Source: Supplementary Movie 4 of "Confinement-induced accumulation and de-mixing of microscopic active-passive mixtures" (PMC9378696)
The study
The authors mix the swimming, two-flagellated green alga Chlamydomonas reinhardtii (strain CC-125) with weakly Brownian polystyrene beads in thin microfluidic devices, and study how the algae's activity and the confining walls affect bead motion.

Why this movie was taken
It uses a circular chamber (200 µm radius) decorated with side channels 190 µm long and 7-8 µm wide, narrower than an alga (8-10 µm across) but wider than a bead (6 µm). Algae and beads are both present; a separate movie shows beads without algae. Single panel, no fluorescent marker; objects look bright on dark, and beads and algae are told apart by size (beads smaller). Recorded at 0.1 frames per second (10 s between frames), but whether the file keeps every frame is unsure. The stated 0.23 µm per pixel does not seem to fit this file; use the chamber diameter, 400 µm, as the scale. No clock or scale bar is visible.

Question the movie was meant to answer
How are beads and algae distributed between the main chamber and the side channels over time?

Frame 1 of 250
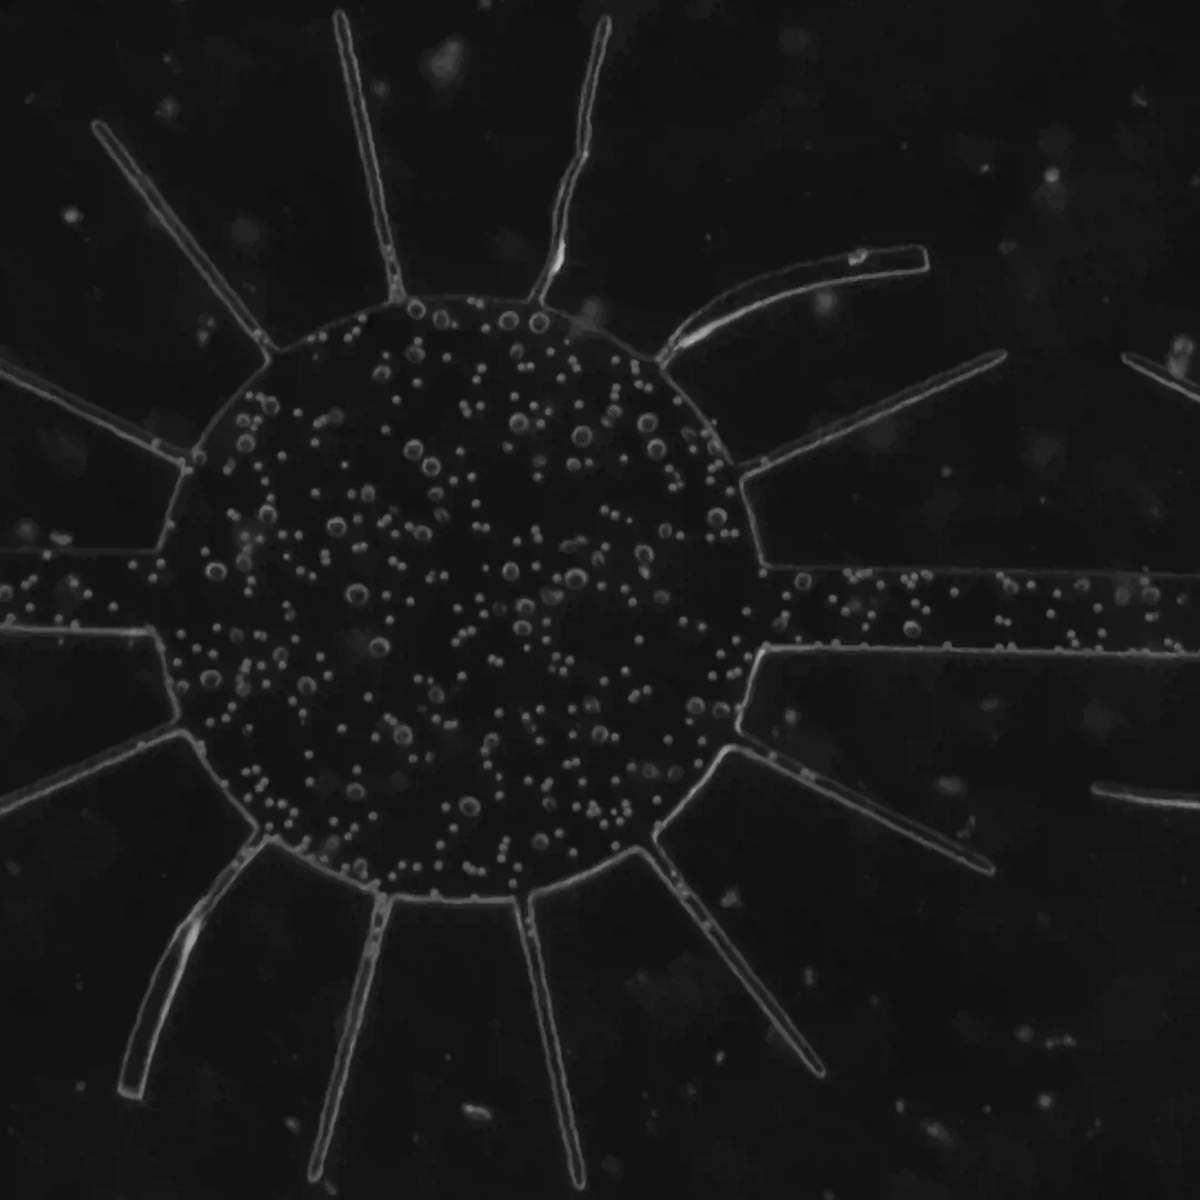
Two populations share this chamber: living Chlamydomonas cells that burn ATP to swim, and polystyrene beads that move only when something pushes them. Each alga is known to row with two flagella beating at roughly 50 Hz, pulling itself along at about 100 µm/s and stirring the fluid around it. The flagella are not resolved here, so the algae appear only as the larger ring-like bodies, several dozen of them among a few hundred smaller beads.

A 6 µm bead left to Brownian motion would take minutes to diffuse its own diameter, so rapid long-range bead transport would have to come from algal collisions and flows, or from bulk drift. The side channels act as a size filter: beads fit, but an alga's 8-10 µm body should not. The experiment therefore asks whether swimmers redistribute beads into spaces that they cannot enter themselves.

The mixture is still spread across the chamber and the two wide access channels, with no obvious separation of algae from beads. Loading has already begun unevenly: one lower right channel holds a short file whose deepest bead lies about 70 µm in, its neighbour holds a pair about 50 µm in, and the lower left-of-centre and upper left-of-centre channels hold a few beads within about 40 µm of the mouth. The other channels are nearly empty. One frame cannot show which algae are swimming, and with 10 s between recorded frames, individual swimming paths will probably not be traceable.

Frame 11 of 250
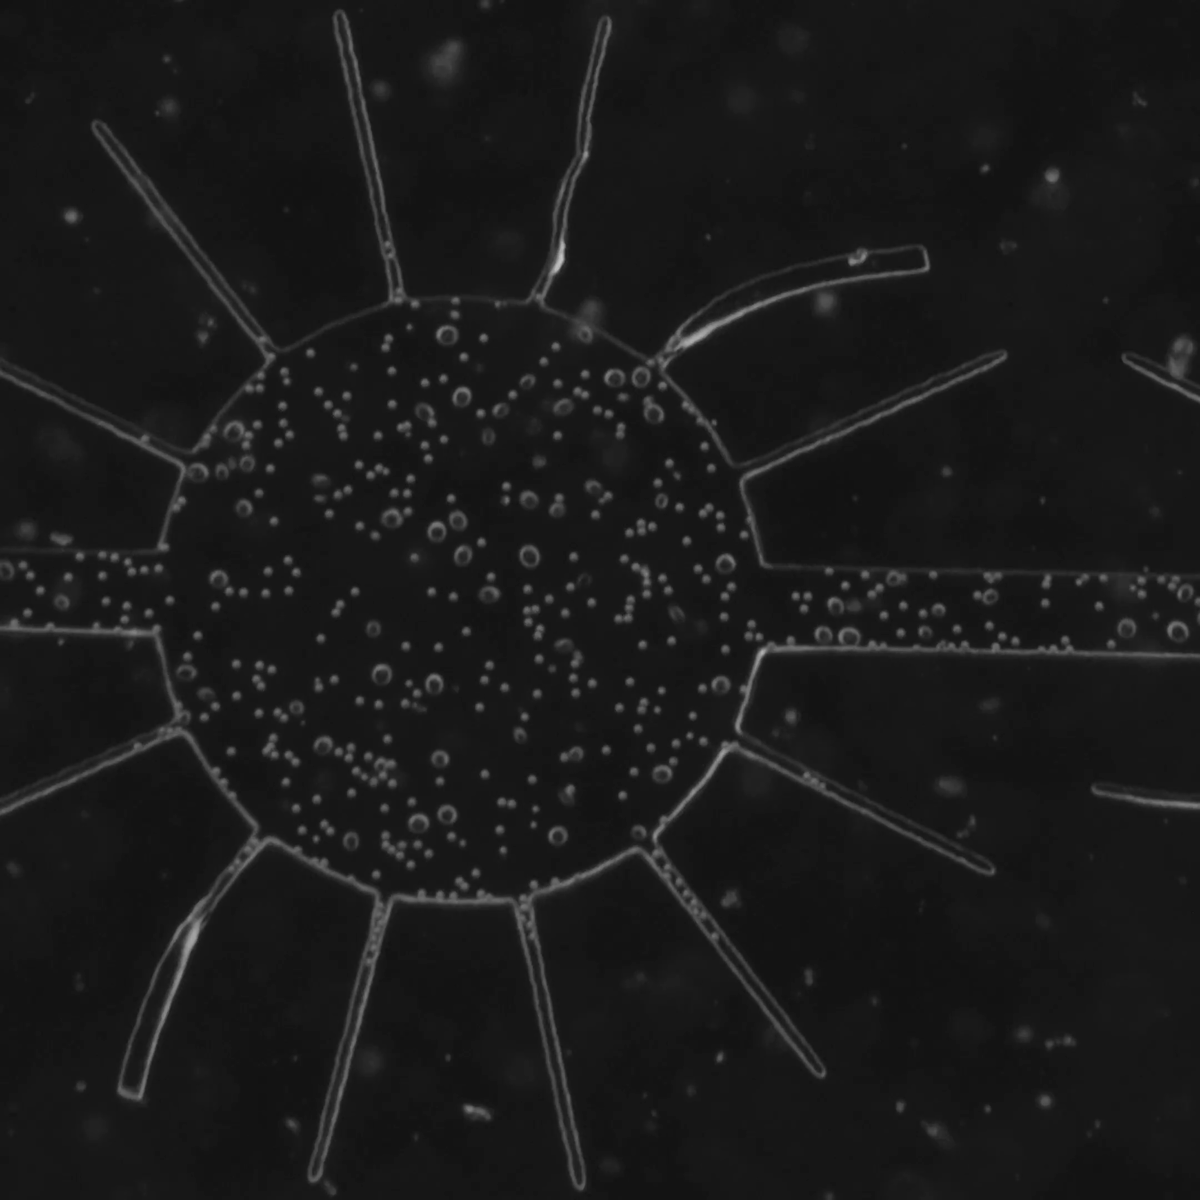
The swimming algae are stirring the whole chamber, and the passive beads are being mixed along with them. From one sampled moment to the next, neither population keeps a recognisable arrangement. Brownian motion alone should move a 6 µm bead only 1-2 µm in 10 s, and uniform drift would carry neighbouring beads along together. The scrambling therefore points to many independent pushes, probably direct algal collisions plus flagella-driven flows, although no single encounter is resolved. In other experiments on this species, brief episodes in which a cell drags a particle along dominate particle transport (PMC4992151).

The files that were already inside some lower channels are creeping inward. In the two lower right channels the lead beads sit about 8-10 µm deeper, where undirected diffusion would give about 4 µm, and one has gained a third bead. Most upper channels remain nearly empty. This unevenness could reflect chance, slight tilt or residual flow, or differences in channel width. Algae stay in the chamber and wide access channels, as expected from the size filter. The chamber still holds most of the beads, so any depletion is too small to judge yet.

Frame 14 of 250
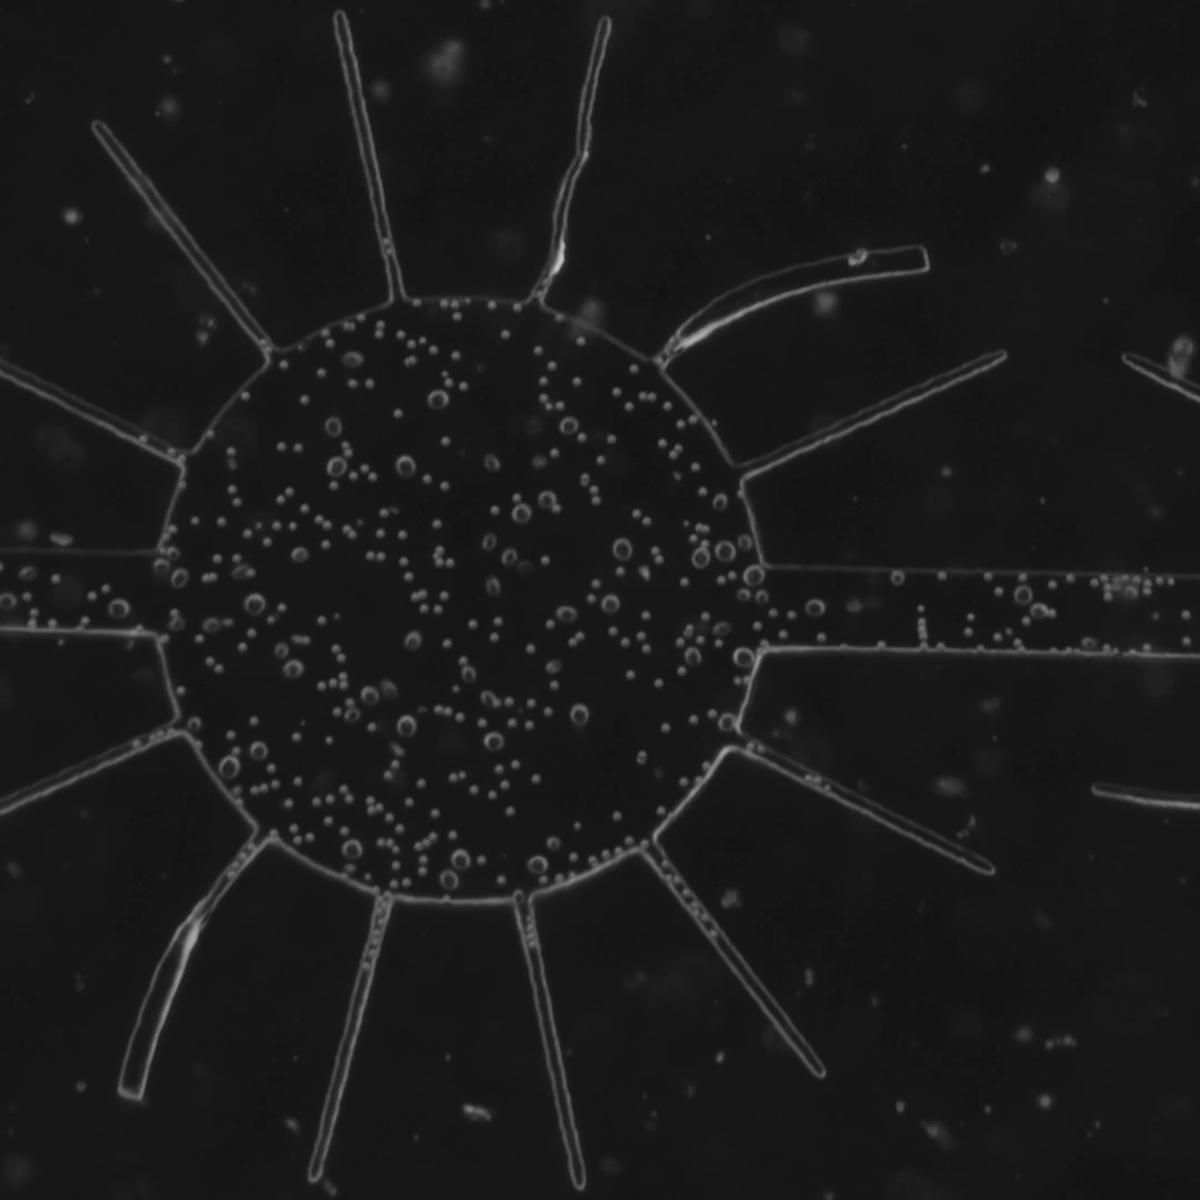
Activity and confinement are now producing two very different kinds of bead motion. In the open chamber, where algae swim, the beads are rearranged so completely between successive recorded frames that none can be followed with confidence. Inside the narrow side channels, the bead files hold nearly the same positions throughout, including the small group partway along the lower right channel and the longer file next to it. This contrast supports the earlier reading that the swimmers drive the mixing: beads that have moved beyond the algae's reach probably lose the collisions and most of the stirring, because narrow walls damp flow, and are left with slow Brownian motion.

Algae do reach the channel mouths, and several lie against them at different moments, but none is seen inside. Such visits could knock beads inward, or back out, although no entry is caught. The files have barely lengthened, so net loading is slow compared with mixing.

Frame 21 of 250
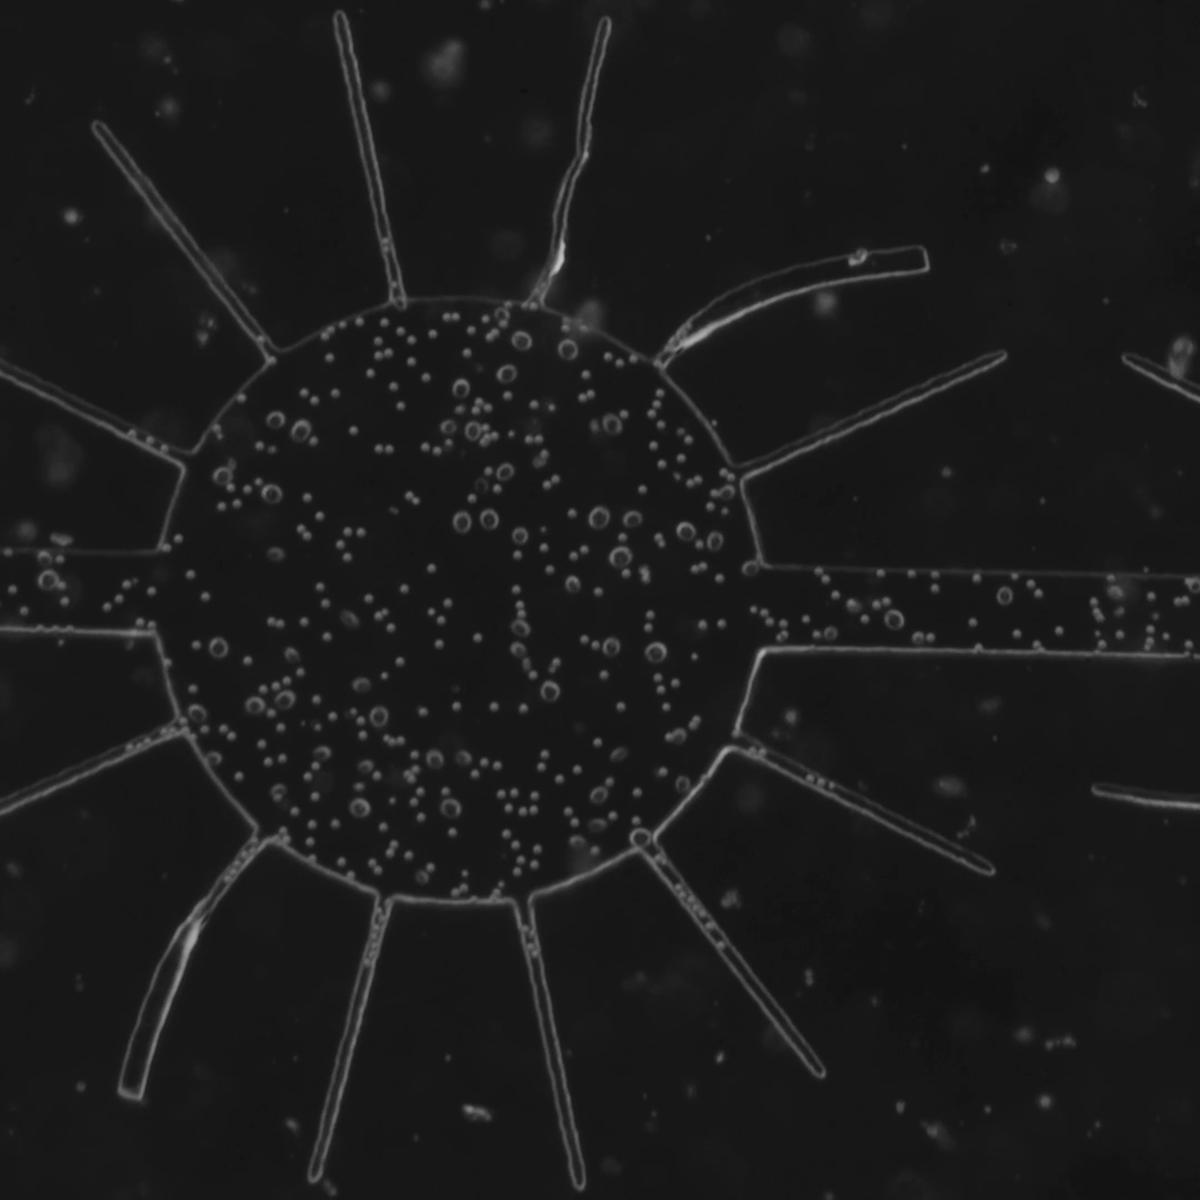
The beads are now entering side channels a few at a time, while the algae go on remixing the chamber. In the upper left channel just above the wide access channel, about three beads now sit in a row. The leading one was already inside and has moved about 10 µm deeper, and the others have come in behind it. The file in the channel just below that access channel also seems slightly longer. In the lower right, the front of the longer file is several micrometres deeper, whereas the group of three beads in the neighbouring channel has moved only about 4 µm, within reach of diffusion. Loading therefore includes both entry at the mouths and slow inward creep of beads that are already inside.

The geometry probably favours retention: 6 µm beads in 7-8 µm channels should not be able to pass one another, so newcomers must queue behind the file. The channels look closed at their far ends, so fluid must squeeze back around each advancing bead, adding drag.

An alga now sits right at the mouth of another lower right channel and goes no further, supporting size exclusion. It could push beads inward or briefly block entry; the file behind it shows no clear jump. In the chamber, crowded and sparse patches come and go without lasting separation.

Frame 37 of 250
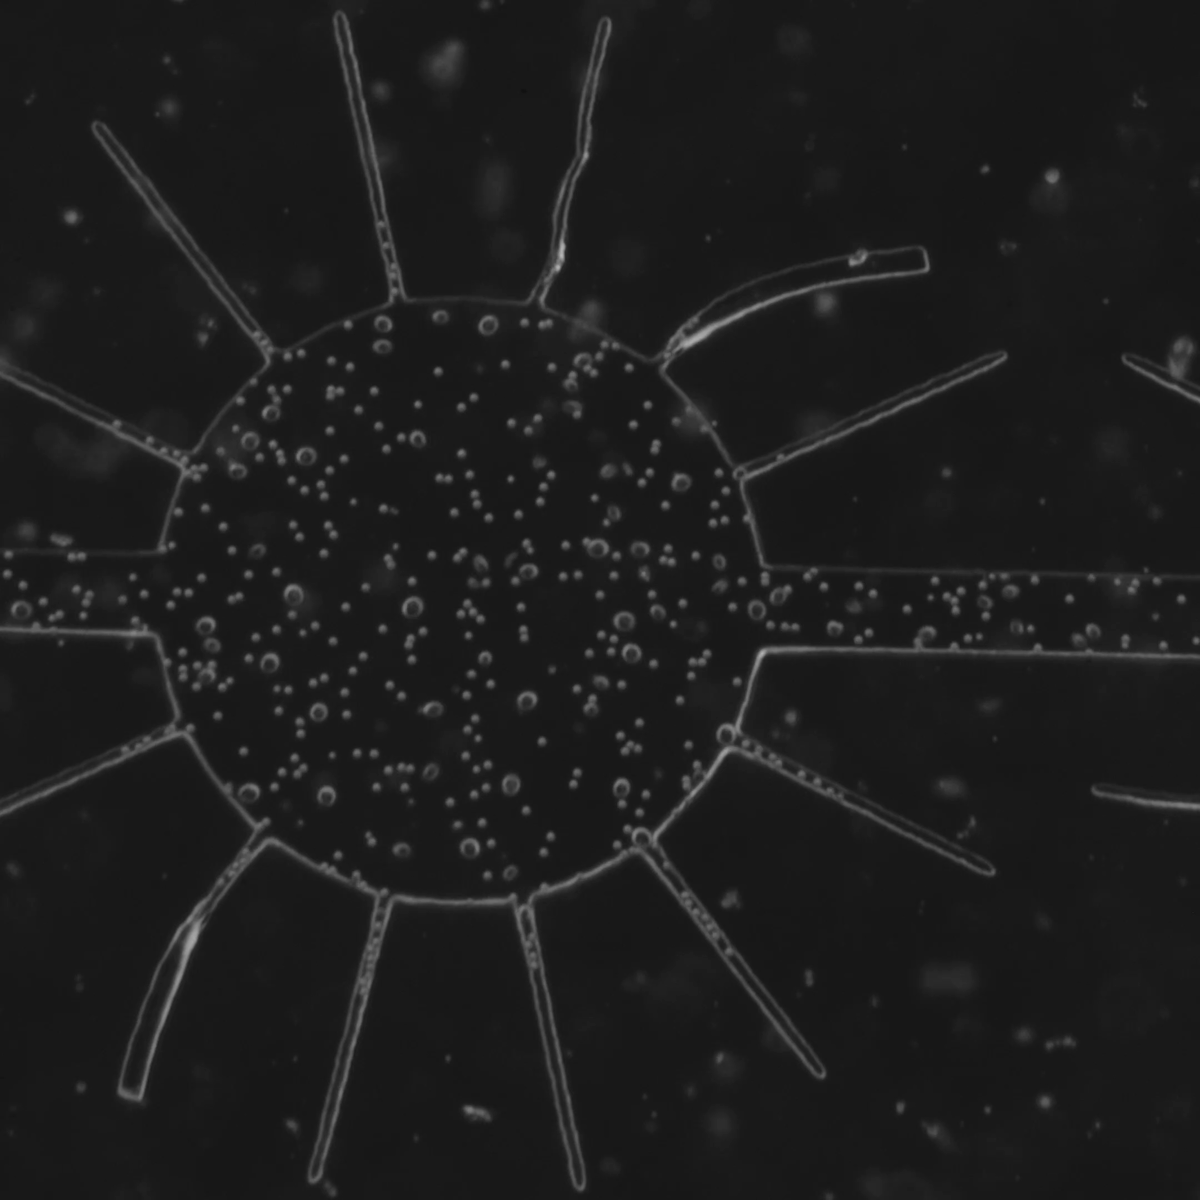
Beads are now loading into channels all around the chamber, but the deepest ones are not being pushed by contact from behind. In the upper left channel above the access channel the lead bead sits about 10 µm deeper, even though the next bead, which lagged well behind it, has stayed almost where it was. The upper left-of-centre channel, which held a pair deep inside, now holds a loose file of about five with its front roughly 12 µm deeper. The previously clear channel just above the right access channel has gained a bead. This wider spread weakens tilt or a one-way flow as the cause of the early lower bias.

The file in the lower left-of-centre channel also reaches roughly 20 µm deeper. If every 10 s frame was kept, free diffusion over this interval would typically give only about 5 µm, and less between walls. Something therefore biases the beads inward. Algal pumping at the mouth could move the fluid along the channel, but a weak inward flow with another origin would look the same.

At one lower right mouth an alga is present throughout, probably lodged there. Another now sits at the neighbouring mouth, ahead of a fuller file. Algae may therefore both push beads and plug their exit.

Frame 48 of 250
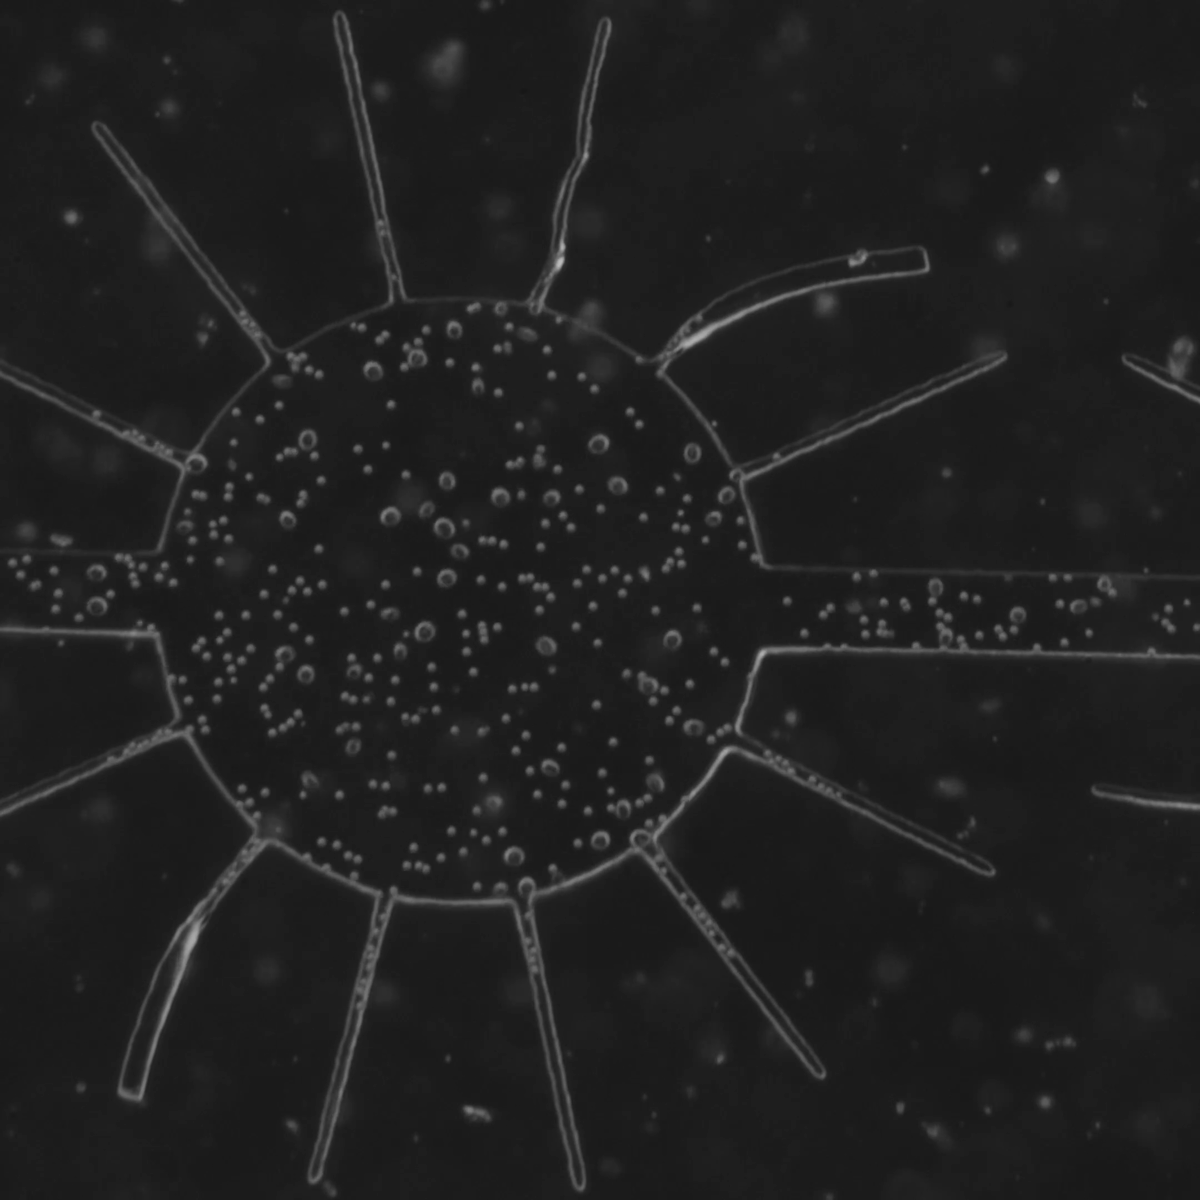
Beads keep moving inward, and the left side loads most visibly this time. In the upper left channel just above the access channel, the lead bead lies roughly 15 µm deeper and the file behind it has lengthened. An alga settles at that mouth about halfway through and stays. It did not start the advance, because the lead bead had already moved about 8 µm before it arrived. Some 25 µm of open channel still separates that bead from the next, so it is not being pushed by contact. A small net flow along the channel would explain this better, whether pumped by algae at the mouth or of other origin. The next channel up has gained a short file, and the file just below the access channel reaches about 12 µm deeper.

Two lower right channels separate pushing from plugging. In one, an alga stays at the mouth throughout, so it is probably lodged, and the file behind it hardly moves: a stationary cell blocks the entrance without feeding it. In its neighbour, the alga has left, yet the beads have not spilled out. Retention therefore does not need a living plug; slow Brownian motion in a narrow, single-file channel may be enough. Mixing in the chamber continues, with no clear depletion of beads.

